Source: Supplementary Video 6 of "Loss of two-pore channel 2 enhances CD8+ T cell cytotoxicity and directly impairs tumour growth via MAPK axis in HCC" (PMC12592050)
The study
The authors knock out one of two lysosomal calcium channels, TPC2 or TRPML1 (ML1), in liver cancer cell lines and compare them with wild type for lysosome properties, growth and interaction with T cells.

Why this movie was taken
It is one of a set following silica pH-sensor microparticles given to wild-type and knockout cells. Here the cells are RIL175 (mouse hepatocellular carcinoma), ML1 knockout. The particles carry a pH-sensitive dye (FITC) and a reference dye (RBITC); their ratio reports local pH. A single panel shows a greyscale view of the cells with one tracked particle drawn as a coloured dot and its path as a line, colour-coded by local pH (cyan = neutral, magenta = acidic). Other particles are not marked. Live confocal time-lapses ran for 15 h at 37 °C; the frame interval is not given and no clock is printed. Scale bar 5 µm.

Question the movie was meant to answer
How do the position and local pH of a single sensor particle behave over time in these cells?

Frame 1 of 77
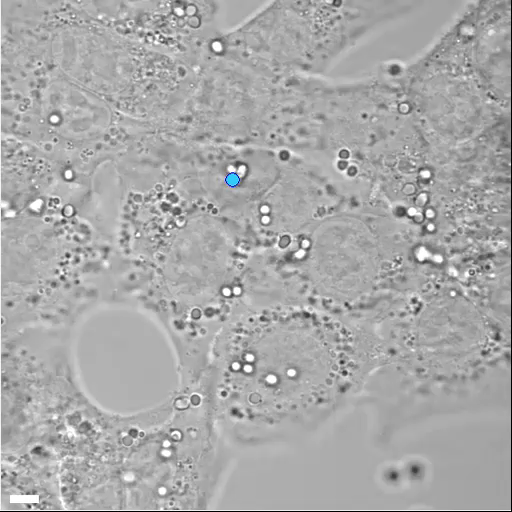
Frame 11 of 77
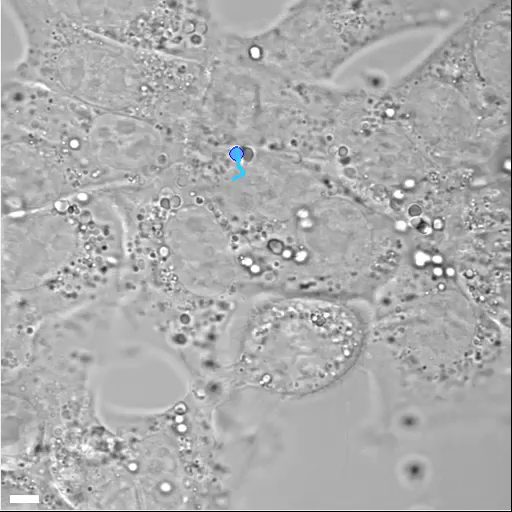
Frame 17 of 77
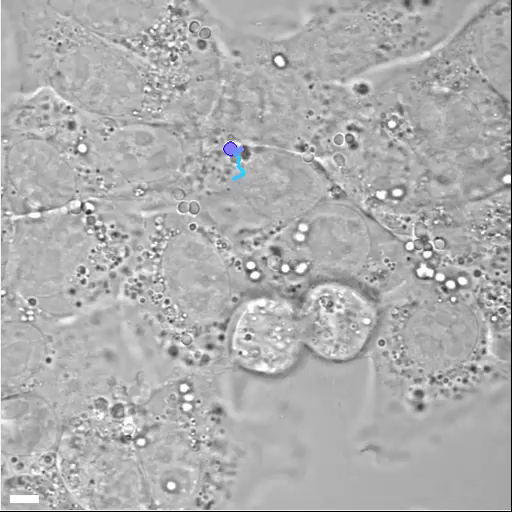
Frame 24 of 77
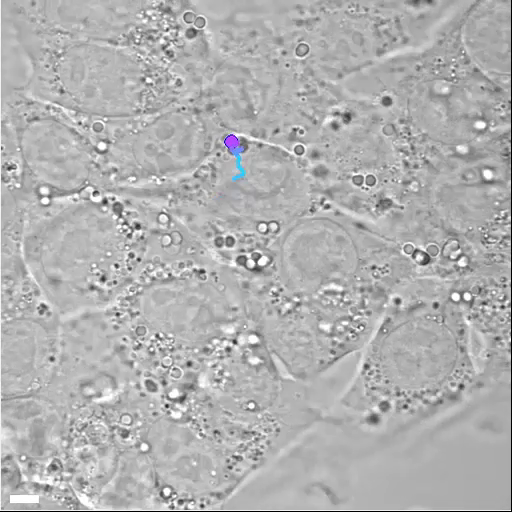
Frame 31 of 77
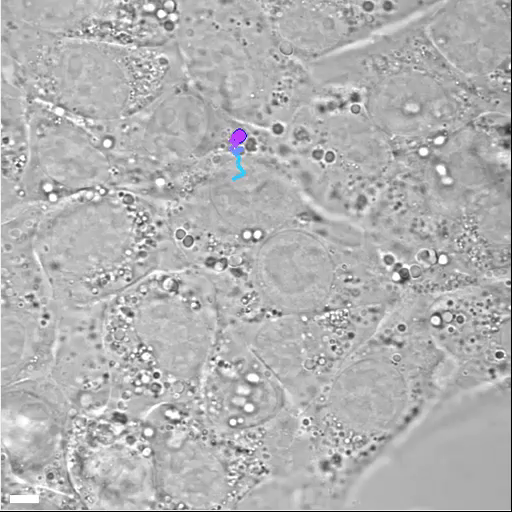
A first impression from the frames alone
The tracked group may sink into the cell layer before its compartment acidifies. Seen: the companions beside the tracked particle are bright at frames 1-5, then dark or ringed from about frames 7-11. The steep acid shift comes only at about 17-21. Two particles over bare area, probably on the glass, are dark and blurred at frames 1-9, which suggests dark contrast marks lower particles and bright contrast higher ones. Inference: the early 5 µm move may be the group leaving the upper cell surface and entering the cell or a cell-cell cleft, with acidification lagging by about ten frames. That would split the slow acidification into a delay before or during sealing and a later proton-pumping phase. The tracked particle itself is hidden by the marker, so its height is taken from its neighbours.

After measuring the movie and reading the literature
Bead group changes contrast; acid delay not shown
Beads beside one tracked pH sensor switch from bright to dark in a single frame, perhaps because they drop relative to the focal plane, but the pH already starts to fall within a frame or two, similar switches happen to other beads, and the contrast later reverses at acidic pH, so the switch does not time entry into the cell.

First, what is missing: no z-stack, membrane dye or quencher accompanies the movie, so whether any bead is inside or outside a cell cannot be tested. The claim concerns one bead group in one movie.

The contrast change is real. The tracked marker moves about 5 µm in eight frames towards the granule-rich edge of a cell. Its neighbours are bright to frame 5 and dark at frame 6. In that step 24 of 26 other bright blobs stay bright, so the focus did not jump everywhere. Two dark, blurred, stationary beads over bare area probably lie on the glass. Together with ordinary optics of small spheres, a local drop relative to focus is the likeliest reading, but it is inferred. Such changes are not rare: 18 of 300 transitions of other bright blobs in frames 1-13 also darken, seven of them at frames 7-8.

The delay is not supported as stated. Marker colour reads pH about 7.0 to frame 6, 6.5 at frames 7-11, 5.7-6.1 at 12-16, and falls fastest at 16-23. Acidification begins one or two frames after the switch; only its steep part is about ten frames later. In Video 7 markers are displaced by about 4 px and fit the greyscale best with a one-frame shift. If that applies here, even this order is uncertain, and a 'companion' could be the tracked bead.

Contrast does not mark entry. Bright beads lie beside the marker again at frames 53-60, when pH reads about 4. In wild-type RIL175 cells (Videos 4 and 7, same field), 19 acidifying track segments could be scored as pH crossed 5.2: 11 were bright, 1 dark, 7 weak. Speaking for the reader, 5 of these 19 showed a dark frame earlier; with 6-9% dark scores per frame at random positions, that is weak support. One pair acidifies while bright and darkens later. Bright-to-dark changes are visible in 4 of 5 opened movies.

The source paper plots slow-then-steep single-bead pH traces, including this condition, but I found no bead-height measure. Supplementary Figure S1 was read as legend only; its images could not be displayed. The plotted curve and this movie disagree in timing, so minutes are not assigned. The nearest paper opened, PMC2699028, separated bead uptake, acidification and lysosomal fusion in epithelial cells in 2009 with a quenching assay. PMC9052195 classified uptake of similar sensors by pH.

Verdict: a real, local contrast change in one group, probably height; uptake untested; the acidification delay not shown.

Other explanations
1. Group already inside at frame 1 and moved or tumbled there (about 35%). For: similar flips in acidic beads; starting pH near 7 fits a new endosome. Against: it also fits medium. Untested. 
2. Whole-field focus change (about 5%). Against: 24 of 26 other blobs stay bright. For: 2 of 26 darken too, the distant pair blurs at frames 11-12, and 7 of 24 darken at frames 7-8. 
3. Overlay or identity problem (about 20%, can coexist). In Video 7 markers sit on average 4 px left and 2 px above the beads and fit the greyscale best with a one-frame shift. If so here, a 'companion' could be the tracked bead, and timing is uncertain by a frame. Not testable with one marker. 
4. Refractive change of surroundings without height change (about 10%), untested.

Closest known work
PMC2699028 (passages opened), nearest: InlA-coated beads in MDCK and Caco-2 cells, internalization 23-32 min, acidification 3-4 min later, lysosomal fusion 74-120 min after internalization. Same: uptake, acidification and later fusion separated in non-professional phagocytes. Differs: real inside/outside assay, populations, no channel knockout. PMC9052195 (passages opened): silica FITC/RBITC beads in MCF-7 and MDA-MB-231 cells sorted into outer, caging and inner events; mean acidification 16-20 min. Differs: no height measure. PMC10456865, PMC6978423, PMC7360967: search results only, not opened. Left as new: only one bead group's contrast change beside a pH trace, with no proof of uptake.

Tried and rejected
Automatic linking of bright/dark beads (918 flips in 9,400 links) missed the companion flip because of overlay masking, so it is not used; the replacement finds that flip. First contrast-against-pH test sampled marker centres and missed beads (no correlation, rho 0.07, p = 0.11); with offset correction and a random-position null, acidic markers are more often at bright beads (65% vs 14% at pH above 6.5, lag 1; rho -0.19), but acidic markers are also slightly more often dark (16% vs 10%) and neutral ones often too faint to score (37%). These are repeated frames of the same beads, not independent. First marker tracker stuck on the trail after about frame 60, replaced. An earlier draft gave the bright pair as 6-9 µm away; re-measured 7.5-9 µm at frame 1 and 11-13 µm at frames 5-6. Video 2 was not opened (limit of 5).

